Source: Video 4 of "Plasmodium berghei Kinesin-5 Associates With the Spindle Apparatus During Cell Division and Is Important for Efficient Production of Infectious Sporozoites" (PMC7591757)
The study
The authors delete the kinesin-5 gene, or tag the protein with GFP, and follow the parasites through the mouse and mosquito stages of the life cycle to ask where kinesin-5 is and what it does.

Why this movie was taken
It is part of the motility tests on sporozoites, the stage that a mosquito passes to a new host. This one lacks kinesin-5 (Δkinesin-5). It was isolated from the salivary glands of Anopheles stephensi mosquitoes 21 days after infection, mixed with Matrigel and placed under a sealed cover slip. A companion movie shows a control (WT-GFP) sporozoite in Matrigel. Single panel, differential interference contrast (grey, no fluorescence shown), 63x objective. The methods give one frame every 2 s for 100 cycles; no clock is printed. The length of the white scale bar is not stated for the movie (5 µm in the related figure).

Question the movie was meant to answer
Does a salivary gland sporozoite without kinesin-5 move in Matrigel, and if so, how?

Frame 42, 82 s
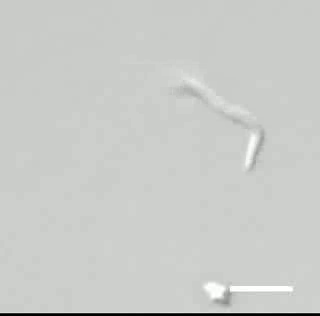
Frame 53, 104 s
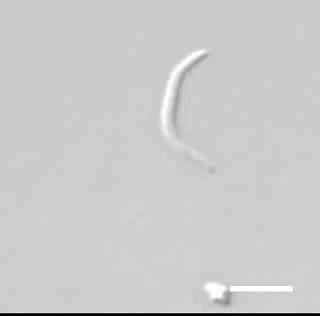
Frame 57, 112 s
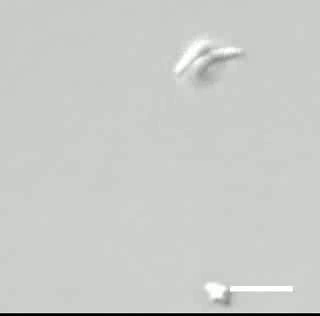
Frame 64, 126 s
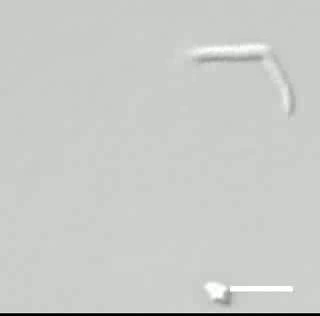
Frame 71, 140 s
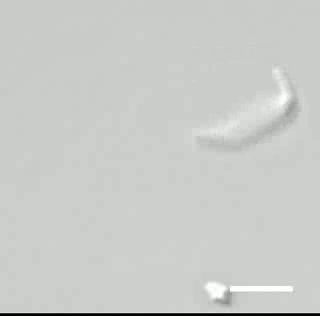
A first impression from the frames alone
Held sporozoite throws a complete extra turn that crosses itself, suggesting release of stored twist as well as compression. Frames: the body is a simple open crescent at 106 s. By 112 s rear and front segments lie side by side, and at 118 s the body forms a closed ring of about 1.5 µm radius (if the bar is 5 µm) that crosses the front segment, adding about one full turn in the cell's existing turning sense. Established: an elastic rod compressed without twist tends to bow, whereas a rod carrying twist readily converts it into a self-crossing loop; helical gliding implies some rotation about the long axis. Inference: while the front was held, the rest of the cell may have kept rolling as well as pushing, so torque from the chiral motor or adhesin layout was stored as twist and released as writhe. That would be a visible sign of torque, which the notes do not consider (they invoke compression only). Natural curvature plus a gel void could also make a loop.

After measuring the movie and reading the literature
Stalled malaria sporozoite folds into a self-crossing loop
In one malaria parasite, filmed once, the front stalled in gel for about 10 seconds while the rear kept coming, and the slack folded into a small self-crossing loop, which pushing alone could explain but which does not show stored twist.

Missing tests first: roll and 3D handedness cannot be read from one DIC plane, no torque model was run, and there is one clear loop in one cell. The stored-twist idea is therefore untested here, not disproved.

A sporozoite is a curved, springy cell that glides by pulling surface adhesins backward along its body. The loop itself is real. At frame 54 the cell is an open crescent. By frame 55 the body behind the front dips out of focus, and over frames 57-60 it forms a ring whose rear strand must cross the front stem in projection. The front nearly stopped, with 1.0 µm net travel in 10 s after about 1.3 µm/s. It was not rigidly held: it slipped back about 0.8 µm once. The rear covered about 9.8 µm, mostly at 0.9-1.25 µm/s with one slow step (bar assumed 5 µm). The excess, about 8.8 µm, is close to the 9.4 µm a ring of 1.5 µm radius needs. The ring then stayed nearly in place while the rear ran through it, and the cell was open by frame 64.

This fits fed-in slack better than a sudden twist release, which might make the rear jump; no jump is seen, though 2 s frames could hide one. Is torque needed? A clamped-front elastic rod pushed beside a wall, without torque or twist energy, made a loop with one added turn in the existing sense in 6 of 48 runs (0 of 16 at lower push; 6 of 32 at higher push). Five of the six share one random seed. So the model shows that pushing can be enough, and that a loop in the existing sense is no proof of torque. It does not show that pushing usually makes loops, and their rarity leaves room for help from rolling. Sporozoites are reported to move on apparently right-handed helices, so rolling is plausible.

In the control in Matrigel, one cell stalls its front for about 8 s while its rear advances and the body curls tightly out of plane. No closed ring is resolved there (0 of 3 other movies), and its arch runs opposite to its earlier on-screen sense. With one cell per line, any kinesin-5 effect on loops is untestable; nothing here calls for one.

The paper reports indistinguishable motility and shows only gliding circles in Figure 1I. The nearest paper describes strong bending of sporozoites in Matrigel, and buckling and spiralling of driven filaments pinned at one end are known. What is left is a single, clear example of a front-stalled cell looping on itself.

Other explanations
1. Stored twist released as writhe, about 12% as main driver. Needed tests: a body mark to see roll, depth to get handedness, a rod model with torque; none could be or was run. For: sporozoites are chiral and apparently move on right-handed helices in 3D; a loop requires about one turn of relative rotation or compensating twist (established); loops are rare in the torque-free model (6 of 48). Against: no burst of the rear at 2 s sampling; torque is not required in the model; the WT curl arches opposite to its earlier on-screen sense, a weak point since the cell was leaving the plane.
2. Tight front-led helical turn, about 13%. For: 3D paths are helical; the ring later acts as a path. Against: the front stays within about 1 µm while the ring forms behind it.
3. Gel void or stiff fibre that dictates the ring, about 10%. The nearly fixed ring fits; the gel is invisible.
4. Kinesin-5 loss: not testable with one cell per line. The WT cell also stalls and curls, and the paper finds motility indistinguishable.
5. Focus or codec artefact: rejected, ring in at least 5 successive frames.

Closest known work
Nearest: PMC12583564 (passages read): WT P. berghei sporozoites in Matrigel, 3D projections, dramatic curvature changes and bending. Left as new: one front-stalled, rear-fed, self-crossing loop.
- PMC12056559 (passages read): motor-driven filaments pinned at one end buckle, rotate and spiral. Same mechanics; filaments in simulation and on surfaces, not cells.
- PMC8033522 (passages read): sporozoite helical paths in polyacrylamide, as in Matrigel; path helices, not body loops.
- PMC12884444 (passage read): curved, chiral, apparently right-handed helices.
- PMC4286792 (passages read): ookinetes; 2D data cannot give 3D chirality; cites sporozoite stick-slip.
- PMC3116815 (one passage): sporozoites in obstacle arrays.
Searches found no closer paper, but they cover titles and abstracts of open papers only, and no paper was read in full.

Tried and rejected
Automatic skeletons broke in ring frames; endpoints corrected by eye. First rod model at lower push: 0 of 16 loops, then repeated at higher push, so the push was chosen after a negative result. Handedness from DIC focus abandoned: depth sign unknown. A second ring was looked for in other main-movie frames and the WT Matrigel movie: kinks, S-shapes, tight curls, no clear ring.

